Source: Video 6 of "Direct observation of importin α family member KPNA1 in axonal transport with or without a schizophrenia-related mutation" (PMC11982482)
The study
The authors culture dorsal root ganglion (DRG) neurons from newborn mice (P2–3) and use live imaging to ask how nuclear import factors, KPNA1 (an importin α) and IPOB1 (importin β1), behave in axons.

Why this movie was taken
To follow both proteins at once in uninjured, untreated axons. Two dual-colour recordings are stacked, each as two greyscale rows showing one axon in separate channels. Upper pair: EGFP-KPNA1 above mCherry-IPOB1. Lower pair: mNeonGreen (mNG)-IPOB1 above mCherry-KPNA1, so the colours are swapped. Brightness reports the expressed fusion protein. Confocal imaging, 60x objective, 37 °C, 2–4 days in culture; the methods state three frames per second. Each pair has its own min:sec clock: 00:00 to 01:19 (upper) and 00:00 to 01:27 (lower). Each pair has its own scale bar, whose length is not given. The labels do not say which end faces the cell body.

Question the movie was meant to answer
How do KPNA1 and IPOB1 signals move along the axon, and how do their movements compare with each other?

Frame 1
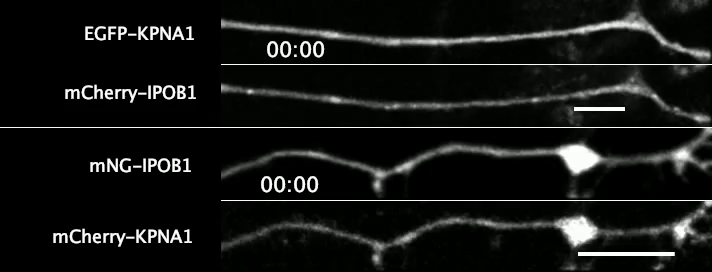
These are living sensory (DRG) axons, far longer than simple diffusion can efficiently serve, so proteins travel along microtubules by kinesin, outward, and dynein, back toward the cell body. KPNA1 and IPOB1 are best known at the nucleus: importin α binds a cargo's nuclear localization signal, importin β binds importin α and carries the complex through the pore, and RanGTP releases it. In other work on injured sensory axons, importins link signalling cargo to dynein for retrograde transport. Here the axons are uninjured, and the question is whether the two proteins move as one complex or partly independently.

At the start, both proteins are distributed along the whole shaft in both axons, as expected if much of each pool is soluble or slowly moving. In the upper axon, KPNA1 is fairly continuous, while IPOB1 also forms a few small bright spots, possible carriers or local accumulations. In the lower axon, both concentrate in a large swelling and at a branch point with fine processes. That swelling probably holds more cytoplasm, and its saturated signal cannot show specific enrichment or binding. Overlap in one frame is not co-transport; that requires spots moving together. The direction of the cell body is also unknown.

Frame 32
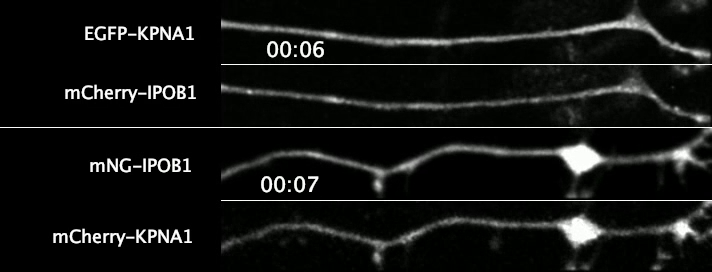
Over these first six to seven seconds, neither axon shows a fast run, so most of the visible KPNA1 and IPOB1 appears to be in a soluble or slowly moving pool. In the upper axon, the two clearest IPOB1 spots stay almost in place. That fits paused carriers or local accumulations better than sustained fast transport, which usually covers several micrometres in this time. A smaller IPOB1 spot, between the main spot and the triangular widening, does creep steadily away from the widening by a small fraction of the scale bar. Some IPOB1 may therefore ride a slow carrier, with no distinct KPNA1 spot on it, although the bright, continuous KPNA1 background could hide a little.

In the lower axon, the swelling persists with both proteins, so it is not a passing packet. The clearest change is at the branch point, where a fine, filopodium-like process becomes longer in the IPOB1 channel. Actin assembly probably drives this, with soluble IPOB1 filling the new volume, though movement into focus could look similar. Shared stationary signal does not yet show that the proteins travel as a complex.

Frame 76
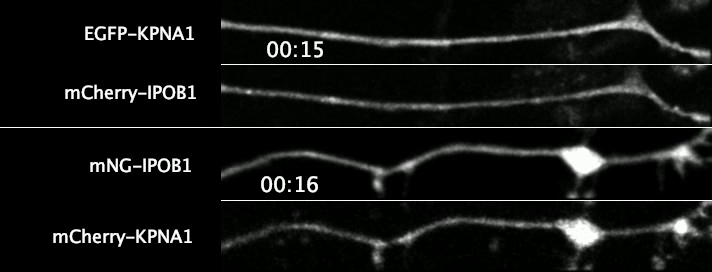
Most KPNA1 and IPOB1 still behaves as a slow or stationary pool, but a small IPOB1 spot in the upper axon is now clearly travelling. It has moved about half a scale bar from its starting place by 00:15, always toward the main IPOB1 spot, without a distinct KPNA1 partner. That is directed but slow, as expected of a carrier that moves with a weak or interrupted motor drive. The two brightest spots and the beads beyond the triangular widening hold their places, so most bright IPOB1 is probably paused or anchored.

In the lower axon, a very faint KPNA1 spot seems to leave the swelling toward the side branch at about 00:10 and to stop and brighten a short way out by 00:15. The fan-shaped branch point's KPNA1 shifts between irregular shapes and ends as a compact, bright spot, while IPOB1 keeps filling the fine processes. KPNA1 may be gathering on a local structure, perhaps a vesicle cluster, but near-saturated signal makes this tentative. The large swelling gradually skews in both channels, so the axon itself is probably being remodelled by its cytoskeleton; this shared change is not evidence of co-transport.

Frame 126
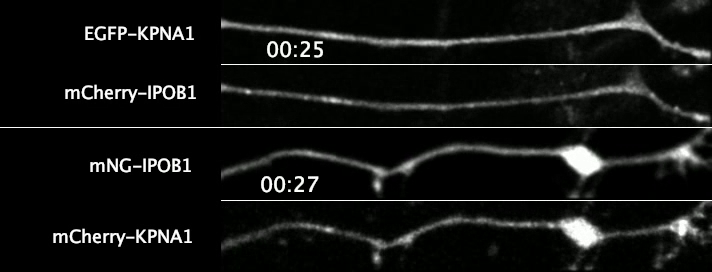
KPNA1 now makes a directed run in the lower axon. A small KPNA1 spot enters at the end of the axon beyond the side branch at 00:22 and heads steadily toward the branch, covering about one scale bar by 00:27. Its constant speed, near 0.2 bar lengths per second, fits a motor-driven carrier on microtubules. IPOB1 shows no matching spot, although its bright, smooth background could hide a dim one. A fainter KPNA1 spot probably runs from the fan toward the swelling between 00:17 and 00:25, so traffic may already go both ways.

At the fan-shaped branch point, the compact KPNA1 spot loosens into an irregular shape, so KPNA1 is not held in a rigid cluster, while IPOB1 brightness hardly changes. A fine process beside the fan shortens, probably by retraction or by leaving focus, and the swelling slants further in both channels, consistent with continued cytoskeletal remodelling.

In the upper axon, the small IPOB1 spot keeps moving and draws close to the main spot, which stays put. IPOB1 is therefore partly mobile and partly paused or anchored in the same stretch of axon.

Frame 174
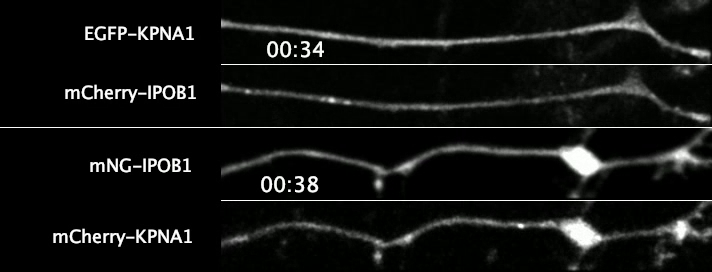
KPNA1 is clearly being carried along the lower axon, as the run begun at 00:22 continues. The bright KPNA1 spot passes the side branch at about 00:30 and keeps going one way, reaching the shaft just short of the swelling by 00:38. It covers several swelling-lengths in about eleven seconds, slowing slightly after the branch but never reversing. Diffusion would spread or wander, so a microtubule motor is probably pulling many KPNA1 molecules together, perhaps on a vesicle. Without knowing where the cell body lies, I cannot say whether that motor is dynein or kinesin. IPOB1 shows no matching spot on this path, so the carrier seems enriched in KPNA1, although a little IPOB1 could be lost in the soluble pool.

A second, longer KPNA1 packet enters from the same end at about 00:31 and creeps the same way several times more slowly, also without visible IPOB1. One axon thus moves KPNA1 at two speeds, probably on different carriers or with different motor drive.

In the upper axon, the travelling IPOB1 spot pauses beside the main spot, which itself sharpens without travelling. KPNA1 is only broadly raised at the main spot, perhaps because the axon is thicker there.

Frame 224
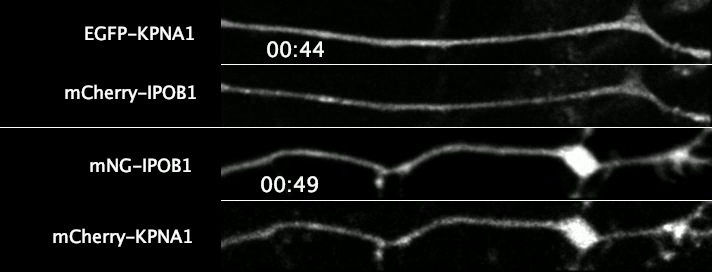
The lower axon's KPNA1 carrier probably crosses the large swelling and continues in the same direction to the fan-shaped branch point. The spot reaches the near edge by 00:40, is lost in the saturated swelling, and a matching spot appears at the far edge at 00:43. It is midway to the fan by 00:45 and beside the bright KPNA1 accumulation there by 00:49. The exit timing fits the earlier speed with little delay, so this is probably the same carrier, on microtubules running through the swelling, although another leaving at that moment is possible. The spot slows on reaching the fan, where it may be pausing or docking, so such deliveries could help feed that accumulation. IPOB1 again shows no matching spot, even on the dimmer shaft beyond the swelling.

KPNA1 also travels the other way: a fainter spot runs from the swelling side past the side branch at about 00:45. Meanwhile the slow KPNA1 packet creeps on toward that branch.

In the upper axon, the travelling IPOB1 spot backs away slightly until about 00:41, then turns toward the main spot again. Such a reversal suggests opposing motors or a loose tether rather than simple drift.

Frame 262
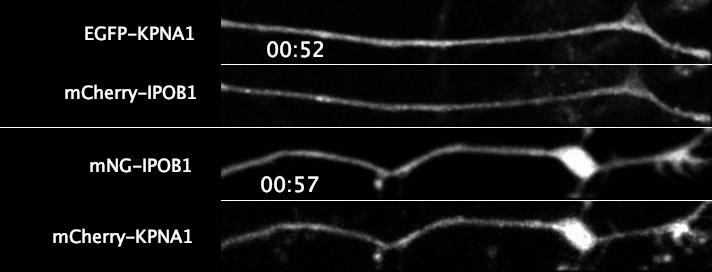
KPNA1 now travels the opposite way in the lower axon: a packet leaves the fan-shaped branch point's side and heads back toward the large swelling. It is on the connecting shaft by 00:50, stays almost in place from 00:51 to 00:53, resumes, and reaches the swelling's edge at 00:56. By 00:57 it is no longer distinct, probably because it has entered the saturated swelling. As it leaves, another KPNA1 spot remains beside the fan, so the carrier that had just arrived probably did not simply reverse; it may have split, or a different carrier may have left the accumulation. The fan may be an exchange site. Both kinesin and dynein could serve these opposite runs if the microtubules share one polarity, as is typical of axons. IPOB1 again shows no matching moving spot on this dim shaft.

The slow KPNA1 packet pauses and then creeps on toward the side branch.

In the upper axon, the travelling IPOB1 spot merges with the main spot at about 00:48, and a spot begins to emerge on its other side by 00:52. It may be the same carrier passing through, or a piece of the main cluster.

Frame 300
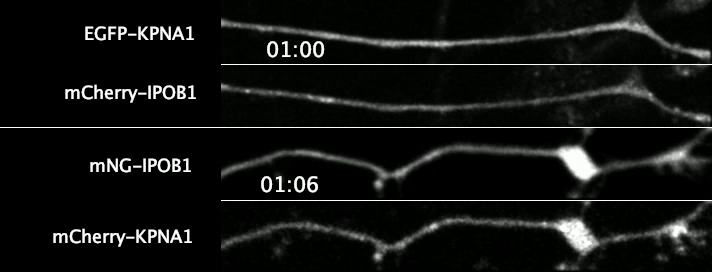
KPNA1 continues its return trip along the lower axon beyond the large swelling, probably on the same carrier. About three seconds after the packet was lost at the fan-facing edge, a bright KPNA1 spot emerges on the opposite shaft at about 00:59 and runs steadily toward the side branch, nearing it by 01:06. It passes a second KPNA1 spot that lingers just outside the swelling, so neighbouring carriers behave independently. The slow KPNA1 packet meanwhile speeds up and approaches the same branch from the other side.

IPOB1 shows no peak on the returning carrier, but a faint IPOB1 rise travels the same way a short distance ahead of it. That could be a dim separate carrier or a moving bulge of cytoplasm, and the two broad signals overlap near 01:06. Around 01:03 KPNA1 brightens briefly at the fan-facing edge of the swelling, without a clear run.

In the upper axon, a spot containing IPOB1 now creeps away from the main spot, and a weaker KPNA1 spot follows the same path at the same time. This is the first sign of the two proteins moving together. The main spot itself stays put.

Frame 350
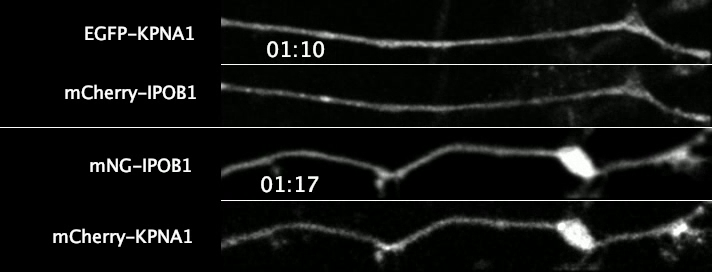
KPNA1 gathers at the lower axon's side branch because the slow packet arrives and stalls there. It comes from the side away from the swelling, reaches the branch at about 01:08, and the signal there nearly doubles by 01:17. The faster returning carrier reaches the same junction from the swelling side at 01:07, and a fainter spot then runs on at the same speed to the far end of the axon by 01:16. Probably that carrier passed straight through while the slow one stopped, so the junction does not block all cargo. IPOB1 rises only modestly at the branch, so the packet is mainly KPNA1.

Another KPNA1 spot leaves the swelling toward the branch at 01:08, stops at about 01:12 and turns back. A direct reversal on one shaft suggests that opposing motors can trade control of a carrier. The fan's KPNA1 accumulation persists.

A short, filopodium-like process appears before the side branch, clearest in the IPOB1 channel, suggesting local actin growth or movement into focus.

In the upper axon, the spot carrying IPOB1 with weaker KPNA1 keeps creeping away from the main spot, which tightens but stays put.

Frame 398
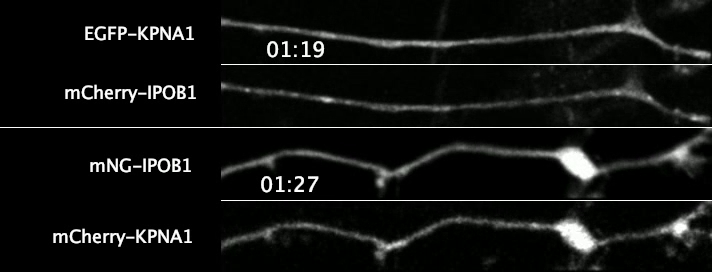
KPNA1 stays concentrated at the lower axon's side branch to the end, at nearly twice its earlier level, and spreads along the shaft across the junction. The slow packet therefore remains stalled or is being handed on very slowly, with no spot seen leaving. The reversed KPNA1 spot returns to the swelling by about 01:25. Along the dim shaft, a faint KPNA1 rise moves toward the fan with a weaker IPOB1 rise, which could be a shared packet or a small bulge of cytoplasm. The fan's KPNA1 stretches toward the swelling at 01:20 and is compact again by 01:27, which fits a persistent pool that may take in such material.

The short process before the side branch is now distinct in both channels, so both proteins probably enter it as soluble pools as it grows or comes into focus.

In the upper axon, the spot with IPOB1 and weaker KPNA1 keeps moving away from the main spot until 01:19. Overall, the lower axon carries KPNA1 both ways without visible IPOB1 on its clearest carriers, while the upper axon shows slow joint movement of the two. The proteins thus seem able to move both together and apart.

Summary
DRG axons hold most of their KPNA1 and IPOB1 as a slow or soluble pool, while a small fraction moves as discrete spots. In the lower axon, a KPNA1 spot enters at 00:22, passes the side branch at 00:30 and nears the large swelling by 00:38. It probably crosses the swelling (00:40–00:43) and reaches the fan-shaped branch point by 00:49. A KPNA1 packet then runs back to the swelling (00:50–00:56). A spot beyond it, probably the same one, reaches the side branch at 01:07, and a fainter spot continues to the axon's far end by 01:16. A longer KPNA1 packet enters at 00:31, creeps toward the side branch from the other side, and stalls there from 01:08 to the end. In the upper axon, IPOB1's main spot barely moves, but a smaller IPOB1 spot travels to it (00:00–00:48). A spot leaves its other side (00:52–01:19) with weaker KPNA1 on it. The lower axon also reshapes its swelling and fine processes.

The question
KPNA1 moves both ways, at two speeds. The fast runs cover about 0.2 scale-bar lengths per second, near 2 µm/s if the bar is 10 µm, as in several of the study's other recordings. On the clearest fast KPNA1 run, before the swelling, IPOB1 rises by at most about 2%, against some 65% for KPNA1. A faint IPOB1 rise does run just ahead of the returning carrier (00:59–01:06). In the upper axon, IPOB1 moves roughly ten times more slowly on the same assumption, and KPNA1 accompanies it from 00:52. The proteins therefore move partly together and partly apart. The movie cannot say how much depends on the axon, tag or expression level, and the two recordings do not reproduce each other. Dim IPOB1 on KPNA1 carriers remains possible, and retrograde or anterograde labels cannot be assigned. In the study's other recordings, spots of IPOB1 alone also move slowly, and free mCherry forms no moving spots.

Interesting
1. A slow KPNA1 packet stalls at the side branch from 01:08 while a faster carrier probably passes through in the opposite direction. The stall is clear, the passage probable. The junction may hold some cargo selectively. Imaging microtubules with Rab7 or RNA-granule markers, and photobleaching the stalled packet, would test what is held and how.

2. KPNA1 carriers run both ways, one turning back directly on the shaft (01:08–01:25). At the fan, another spot remains when a packet leaves (00:50), so exchange or splitting there is likelier than simple reversal. Opposite runs are secure; identities are not. Photoactivating single packets, and inhibiting dynein or kinesin, would test this.

3. In the upper axon, one IPOB1 spot stays fixed while a moving spot merges with it and another leaves carrying both proteins. This may be exchange between a paused cluster and a carrier, or two carriers passing; the co-movement is clear, the exchange a guess. Photoactivated IPOB1, with an organelle marker, would tell.

